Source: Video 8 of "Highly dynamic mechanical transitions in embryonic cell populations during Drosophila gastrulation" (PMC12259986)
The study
The authors use line-scan Brillouin microscopy, coupled to a fluorescence light-sheet microscope, to map material properties of cells in living, intact Drosophila embryos during gastrulation. The Brillouin shift (GHz) is used as a proxy for the longitudinal modulus, an elastic stiffness probed here roughly along the apical-basal axis of the cells.

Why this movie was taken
To compare the Brillouin map with the actomyosin cytoskeleton in the mesoderm around ventral furrow formation. The embryo carries two transgenes and no drug treatment is mentioned. Three stacked panels show the same cross-sectional view, probably with ventral at the top as in the sister movies: utrophinABD-GFP (F-actin, inverted grey, darker = more signal), non-muscle myosin light chain-mCherry (inverted grey), and Brillouin shift (colour bar 5.00 GHz dark to 5.28 GHz yellow). The printed clock runs from -03:20 to 21:40 min over 16 frames, about 1 min 40 s apart; what defines time zero is not stated for this movie. Blue scale bar probably 50 µm.

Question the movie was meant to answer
How are F-actin, myosin and the Brillouin shift distributed in this tissue over time, and how do their locations compare?

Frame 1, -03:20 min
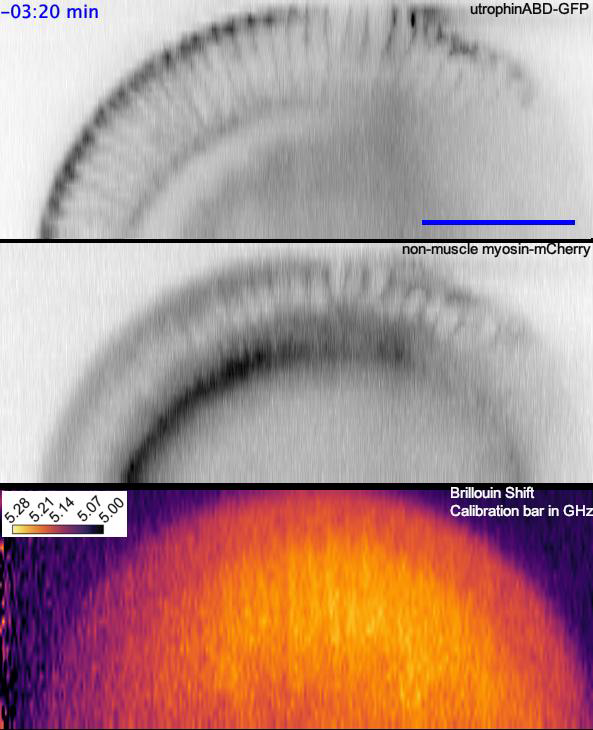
The blastoderm here is a single layer of tall epithelial cells wrapped around the yolk, apical ends outward, seen in cross-section with the prospective mesoderm probably at the top. In ventral furrow formation as known from other work, Twist and Snail activate Rho signalling in these ventral cells. Myosin II then gathers on their apical actin meshwork and contracts it, while basal myosin declines, so the cells constrict apically, lengthen and fold inward. The experiment asks whether the longitudinal modulus, read through the Brillouin shift, changes where and when this actomyosin reorganises.

At this point the tissue has not folded: the layer is smoothly curved, with no furrow. F-actin lines the lateral membranes and is dense at the apical cortex of the flanking cells, with a fainter basal band. Myosin lies mainly at the basal side, probably left from the contractile rings that close cells during cellularization. It is already fainter and more diffuse under the ventral cells than along the better-seen flank, perhaps an early basal loss, and no strong apical band is present. The weaker signal on the opposite flank is probably optical attenuation.

The Brillouin shift rises with depth through the ventral cells, from about 5.17 GHz near the apex to a broad maximum near 5.22 GHz. That maximum starts beneath the nuclei and straddles the blurred basal boundary, then falls again deeper in the yolk. In the sister movie with labelled membranes the yolk clearly reads lower than the cells, so the high values probably belong mostly to the cells' basal cytoplasm. The zone is far broader than the basal myosin band and fades along the flank where that band is densest, so neither cortical actin nor basal myosin marks it.

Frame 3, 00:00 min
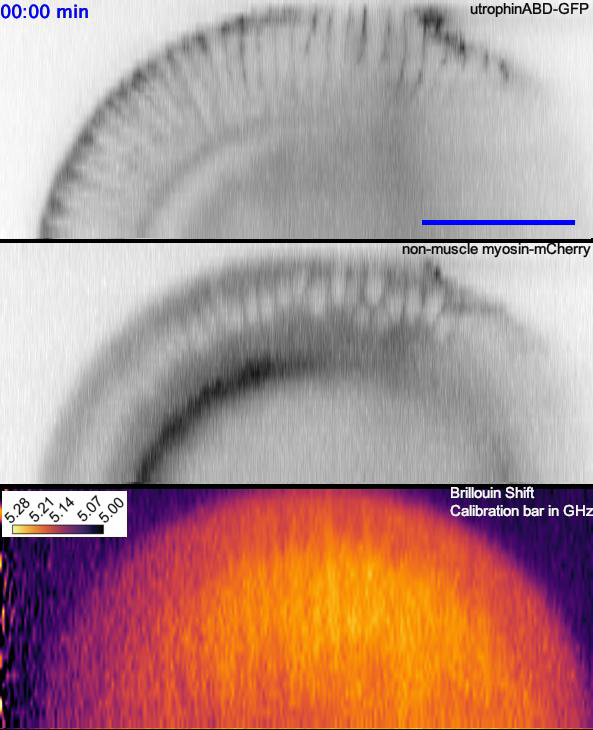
The ventral cells are losing their basal myosin, which supports the early basal loss suggested before. The band that remained under them has nearly dispersed into diffuse cytoplasmic signal, while the neighbouring flank keeps a dense basal band ending at a fairly sharp edge. Because one side fades faster than the other, this looks like regional regulation rather than bleaching, probably downstream of Twist and Snail. In other work, basal myosin falls about 3.5-fold in the ventral cells and only about 1.5-fold laterally, and keeping it high blocks the cells' shortening and invagination (PMC6276876).

The basal boundary has moved 2 to 3 µm inward in both regions, so cells are still elongating, perhaps finishing cellularization. The flank's apical F-actin has lost over a third of its contrast since -03:20 and become less continuous. This may be the apical cap thinning as cellularization ends, though the cause is not shown. Nuclei, seen as pale ovals excluding myosin, sit at uneven depths in the ventral cells. The small bright focus of myosin and F-actin on the dimmer side lies at a step in the fluorescence outline. The Brillouin outline shows no such step, and sister embryos carrying other markers show a similar bright step there, so it is probably optical and not contraction. There is no furrow.

The Brillouin pattern barely changes, by about 3 MHz or less in the ventral cells, so basal myosin loss has no obvious counterpart in longitudinal modulus here.

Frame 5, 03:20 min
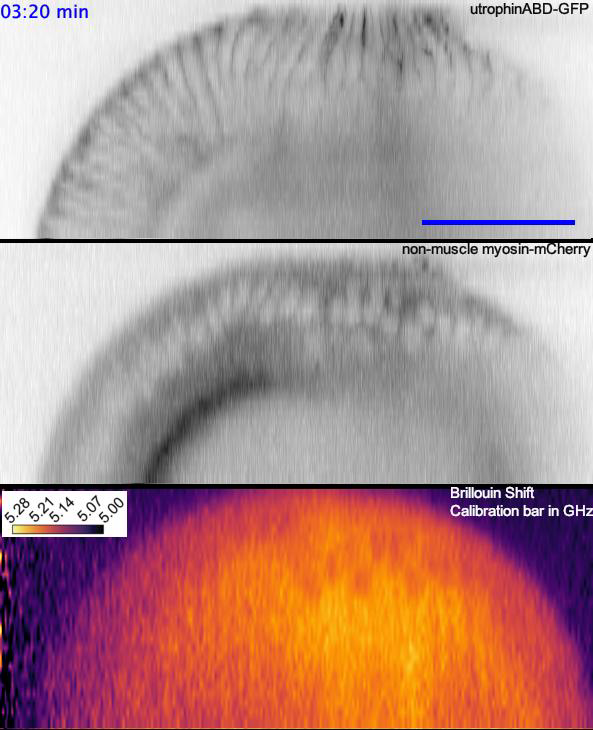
The ventral cells appear to be starting to constrict apically. Their F-actin-lined lateral membranes have gathered into dark, closely spaced streaks that converge toward the surface, and the neighbouring flank membranes now curve toward them, as if pulled. The ventral surface looks flatter, though the field edge limits that reading, and there is no furrow. Several ventral nuclei sit deeper, with myosin-rich cytoplasm above and between them. Displacement by apical squeezing would fit, as known from other work. Apical F-actin over the flank keeps fading, so the actin that stands out is increasingly that of the ventral cells.

Myosin is still not a sharp apical band. Basal myosin is now almost gone beneath the ventral cells and is also fading at the flank's edge. The basal boundary has moved inward by about 6 µm beneath the ventral cells but only 1 to 2 µm in the flank, so the ventral cells are now lengthening more.

The Brillouin shift has risen by about 10 MHz in the outer part of the central layer, starting by 01:40, while the zone 20 to 35 µm deep has fallen by a similar amount. The two changes could reflect nuclei and cytoplasm trading places rather than general stiffening. The pattern matches no single actomyosin structure.

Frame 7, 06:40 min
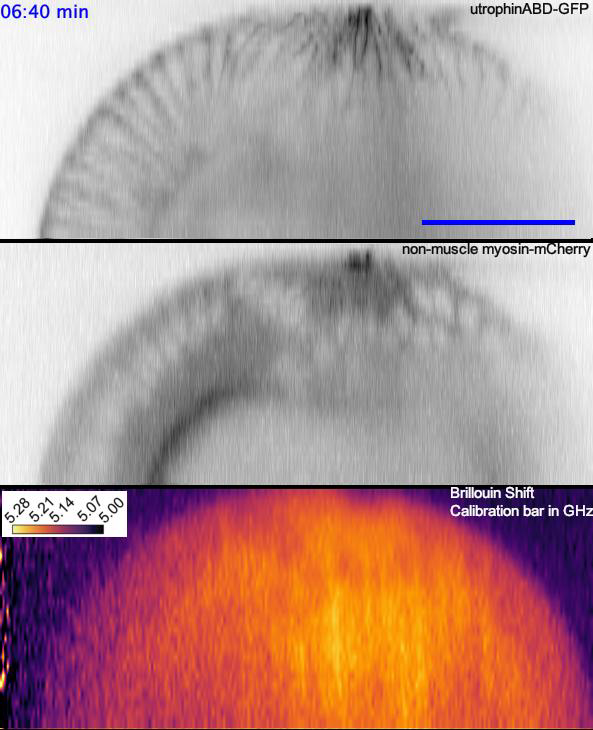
The ventral cells are now clearly constricting apically. Myosin has gathered into a dense apical focus roughly 8 µm wide at the ventral midline, faint at 05:00 and then strengthening quickly, exactly where the F-actin-lined membranes converge into a tight fan. Membranes on both sides slant toward this point, so contraction is probably pulling on neighbouring cells through their apical junctions. Rho-driven myosin recruitment, known from other work, would explain both signals concentrating together, although crowding of narrowed apices also adds to them.

Myosin-rich cytoplasm fills the space beneath the focus, and the orderly row of pale nuclei is disrupted and lies deeper, consistent with nuclei being squeezed basally. The faint basal boundary beneath the ventral cells has sunk by about another 7 µm, so they lengthen as they constrict. The flank keeps a weaker basal myosin band and its boundary stays put. No furrow is visible yet, though the field edge crops the surface.

The Brillouin shift rises only slightly in the outer central layer, with no sharp peak at the apical focus. The highest values remain about 50 µm deep, now just inside the basal ends of these lengthened cells. Actomyosin concentration alone therefore does not predict the modulus here.

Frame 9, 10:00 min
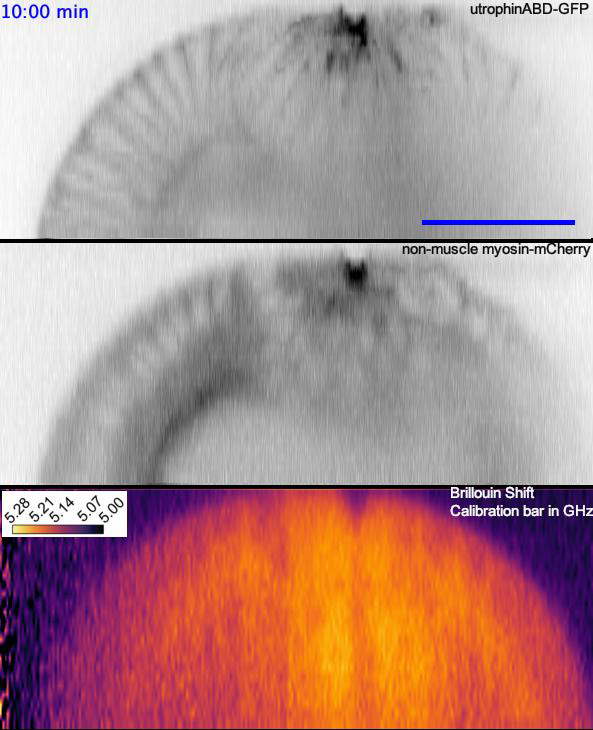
The ventral furrow has begun to form. Myosin at the constricting midline apices strengthens sharply by 08:20, already forming a shallow cup, and the focus then sinks about 3 µm, leaving a pale notch above it. F-actin coincides with it, and the surrounding actin-lined membranes tilt toward the pit. Contraction therefore builds before the surface visibly deepens, as expected if apical tension bends the sheet inward.

Beneath the pit, the mesoderm's basal boundary has lost its smooth arc and bulges into the yolk. Cytoplasm and nuclei are probably being pushed basally in cells that keep nearly constant volume and have already shed basal myosin. The neighbouring flank keeps its basal band and is a few micrometres thinner than at 06:40, so its cells are not lengthening with the mesoderm.

The Brillouin shift rises only slightly on both sides of the midline, by about 3 to 7 MHz in the outer 35 µm. The centre stands out more because the deep tissue farther to each side falls by about 10 MHz. This may be yolk taking the place of cells there, since yolk reads low in the sister movie. The low-shift notch at the pit probably includes perivitelline fluid, so it does not show that the actomyosin focus is soft. The raised region is still far broader than that focus.

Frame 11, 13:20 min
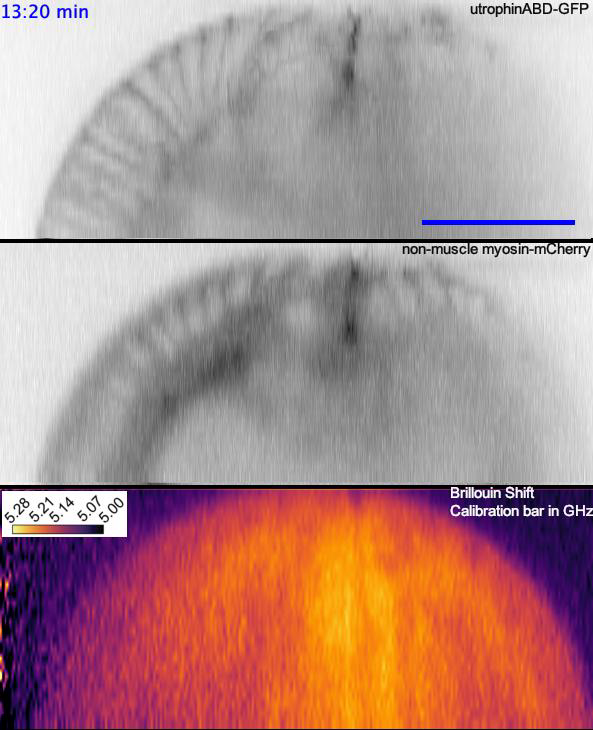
The mesoderm is now invaginating rapidly. The myosin focus sinks roughly 18 µm in 3 min 20 s, stretching into a stalk with a broader deep end by 11:40, then a thin midline seam. F-actin follows the same path, so the seam is probably the constricted apices folded together as the furrow closes. Nuclei now flank it. Actomyosin is densest around 11:40 and weaker at every point by 13:20. Myosin summed along the whole midline has not clearly fallen, so much of this thinning is probably the same myosin spread over a longer seam. F-actin has dropped by about a third, which may be early loss or stronger dimming with depth.

The flanking cells shift toward the midline, with their orderly nuclei now lying closer to the furrow. They keep basal myosin, but the band has risen toward the surface as the layer thins by about 3 to 5 µm. In other work the lateral ectoderm shortens even in snail mutants that make no mesoderm (PMC8896829), so this may be an active push and not just stretching by the furrow.

The high Brillouin shift narrows onto the midline. At 20 to 35 µm deep it rises by about 12 MHz, with a maximum around and just below the furrow tip, and about a third of the highest-shift area now overlaps the brightest F-actin. This is the clearest rise within the folding mesoderm so far. It holds while actomyosin thins, so local myosin density alone does not set the modulus; cell crowding may contribute.

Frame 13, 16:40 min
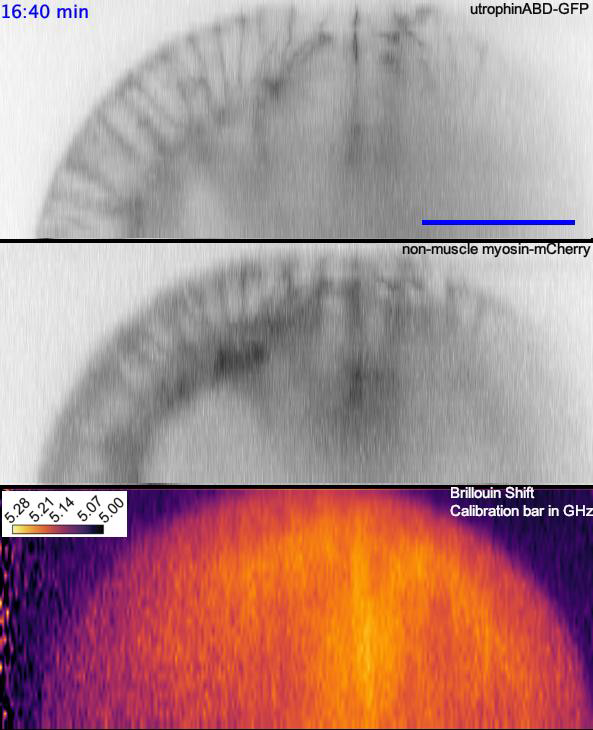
The mesoderm is finishing its internalisation as the flanking ectoderm draws over it. By 15:00 the deep myosin focus has sunk about another 10 µm, then about 5 µm more by 16:40 as it slows and becomes diffuse. Above it, F-actin persists as a thin midline seam, and the surface notch in the Brillouin map has disappeared by 15:00, supporting closure of the furrow. Summed midline myosin stays nearly level to 15:00 and then falls by more than half, while F-actin drops earlier. Disassembly is therefore likely now, although depth also dims the focus.

The flank's dense myosin edge moves back toward the midline, with a thinner extension nearly reaching the seam. An oblique F-actin line rises with it, probably the basal border of shortened ectodermal cells; the flank is now about 9 µm thinner than at its thickest. Ectodermal convergence may therefore be helping closure while apical contraction wanes. Similar fine bands across the midline probably mark the same border.

The Brillouin maximum follows the tissue inward to about 50 µm by 15:00, then narrows and dips by about 10 MHz. Its decline comes with the fall in summed myosin but after the loss of F-actin, so tissue shape, crowding or composition may influence the modulus as well.

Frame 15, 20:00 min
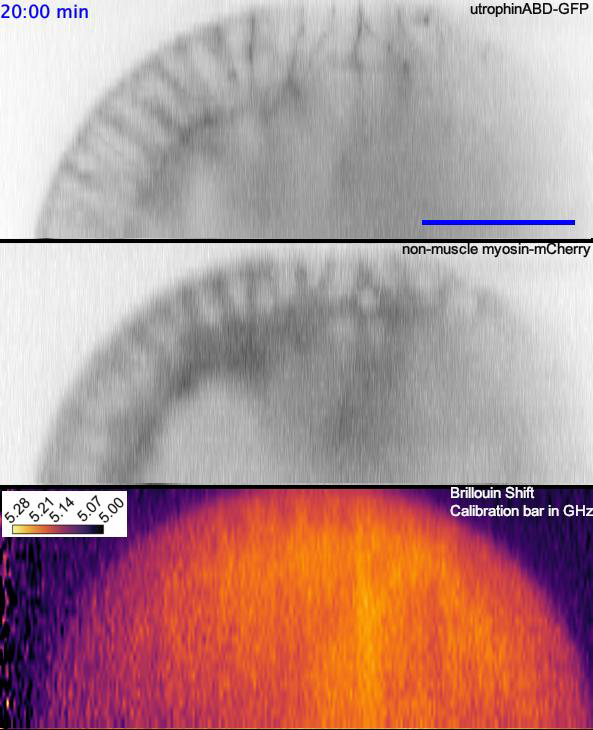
The mesoderm is now inside, and the ectoderm is settling into a continuous sheet over it. A row of pale nuclei with myosin-rich cytoplasm beneath them spans the midline, and actin-lined lateral membranes stand more upright there. The midline F-actin seam shortens and by 20:00 forks at its inner end, probably where ectodermal cells meet above the internalised tissue. In other work these are the mesectoderm cells, which meet at the midline to seal the mesoderm in and then divide once (PMC12951602). A pale, roughly 7 µm disc beside the seam may be a nucleus or a cell rounding for division, but one frame cannot show which.

The contractile structures are dispersing. The deep myosin focus spreads into a faint haze centred about 10 µm deeper, and its F-actin is almost lost. The flank's dense basal myosin also fades and broadens, most of it by 18:20, so tension there has probably eased as closure completes.

The midline Brillouin ridge is relaxing: its excess over tissue at the same depth falls by about a third, from roughly 33 to 21 MHz. What remains has no matching actomyosin structure, since the highest-shift area now shares almost nothing with the brightest F-actin or myosin. Local actomyosin density alone therefore does not set the modulus. Packed mesoderm, or a component not labelled here, could sustain it.

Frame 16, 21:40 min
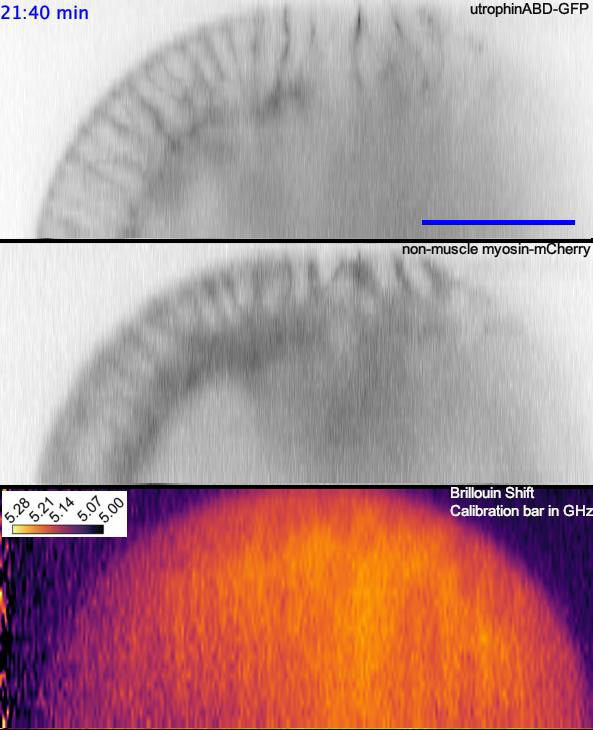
The ectoderm is reorganising over the internalised mesoderm. Beside the midline, lateral membranes marked by F-actin stand as straight columns, and myosin-rich streaks reach almost to the surface between elongated pale nuclei. These are probably narrow cytoplasmic spaces between nuclei in tightly packed cells rather than a new contractile ring or band. Germband extension, which begins around this stage in other work, may also be carrying new cells through this plane. The pale disc is gone with no division figure in its place, so this movie does not support a mitotic reading.

The seam of F-actin persists near the surface, while the deep myosin haze fades further. The flank keeps a broad basal myosin band.

The midline Brillouin ridge has broadened and lost its sharpness, but the central tissue stays about 20 MHz above its surroundings beneath a lower-shift surface layer. Across the movie, the high-shift ridge sharpened in the folding mesoderm and then partly relaxed, but it never matched actomyosin's narrow distribution and outlasted its peak. Crowding, geometry or composition may contribute. Part of the contrast also came from the tissue to either side falling, perhaps as yolk filled the space beside the fold.

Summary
The ventral mesoderm folds by shifting actomyosin from its basal to its apical side. Between -03:20 and 03:20 the ventral cells lost basal myosin while the lateral ectoderm kept more of it, and their F-actin-lined membranes gathered toward the surface. In other work, Twist and Snail drive this switch through Rho signalling. By 06:40 myosin and F-actin had concentrated at the midline apices, and the cells had lengthened by over 10 µm. By 10:00 the contracting apices had sunk into a pit while the basal side bulged into the yolk. This fits cells of nearly constant volume, freed basally, being squeezed inward. The focus plunged about 18 µm by 13:20, densest around 11:40, then spreading along the seam; summed myosin fell only after 15:00. Meanwhile the flank thinned by about 9 µm. By 16:40 the furrow had closed to a thin F-actin seam as ectoderm converged over it, and by 21:40 the contractile structures had largely dispersed. The Brillouin shift, high at first across the cells' basal half, rose slightly near the ventral surface from 01:40, sharpened into a midline ridge by 11:40 to 15:00, and then partly relaxed. In other embryos the mesoderm rises transiently by 10 to 20 MHz (PMC10172129).

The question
The movie answers this partly. F-actin and myosin coincide at the constricting apices from 06:40 to 11:40, but differ elsewhere: F-actin also lines lateral membranes, while myosin is strong basally, first beneath the whole layer and later mainly in the flank. The Brillouin ridge accompanies the folding mesoderm, yet the apical focus has no peak of its own (06:40, 10:00). The areas overlap partly along the closing seam (13:20 to 16:40), about a third for F-actin and under a fifth for myosin, and almost not at all afterwards (18:20, 20:00). The dense basal myosin of the flank has no matching Brillouin band (-03:20, 03:20). Local actomyosin therefore does not predict the shift here. One embryo, signal loss at depth, blurred depth resolution, changes of only 10 to 20 MHz and no perturbation leave the cause unresolved.

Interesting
1. The shift near the ventral surface rises by about 10 MHz by 03:20, before the myosin focus at 05:00, while the zone just below falls. Descending nuclei could explain both; microtubules, crowding or composition could set the later ridge, which outlasts the actomyosin. I am moderately sure of the pattern, less of its cause. Depolymerising microtubules, or inhibiting Rho kinase, during Brillouin mapping would help separate these, with refractive index and density measured.

2. The ectoderm's basal myosin ends at a sharp edge, which rises toward the surface as the flank thins and then moves toward the midline, dense at 16:40 and faded by 21:40. It might help shorten the ectoderm, which in other work shortens even without mesoderm (PMC8896829), or hold its basal side during closure. The pattern is clear, its function a guess. Local optogenetic inhibition of basal contractility, with laser cuts to measure tension, would test it.

3. The mesoderm keeps sinking after actomyosin density peaks, about 10 µm from 13:20 to 15:00, while F-actin falls and summed myosin does not. Late internalisation may still use apical tension, or rely on ectodermal pushing or stored elastic stress. In other work, losing myosin after a transitional stage does not stop invagination (PMC8896829). I am moderately sure of the timing, since depth dims F-actin more. Ablating the flanks, or inhibiting apical myosin after 11:40, while mapping the Brillouin shift would show whether the ridge needs either.

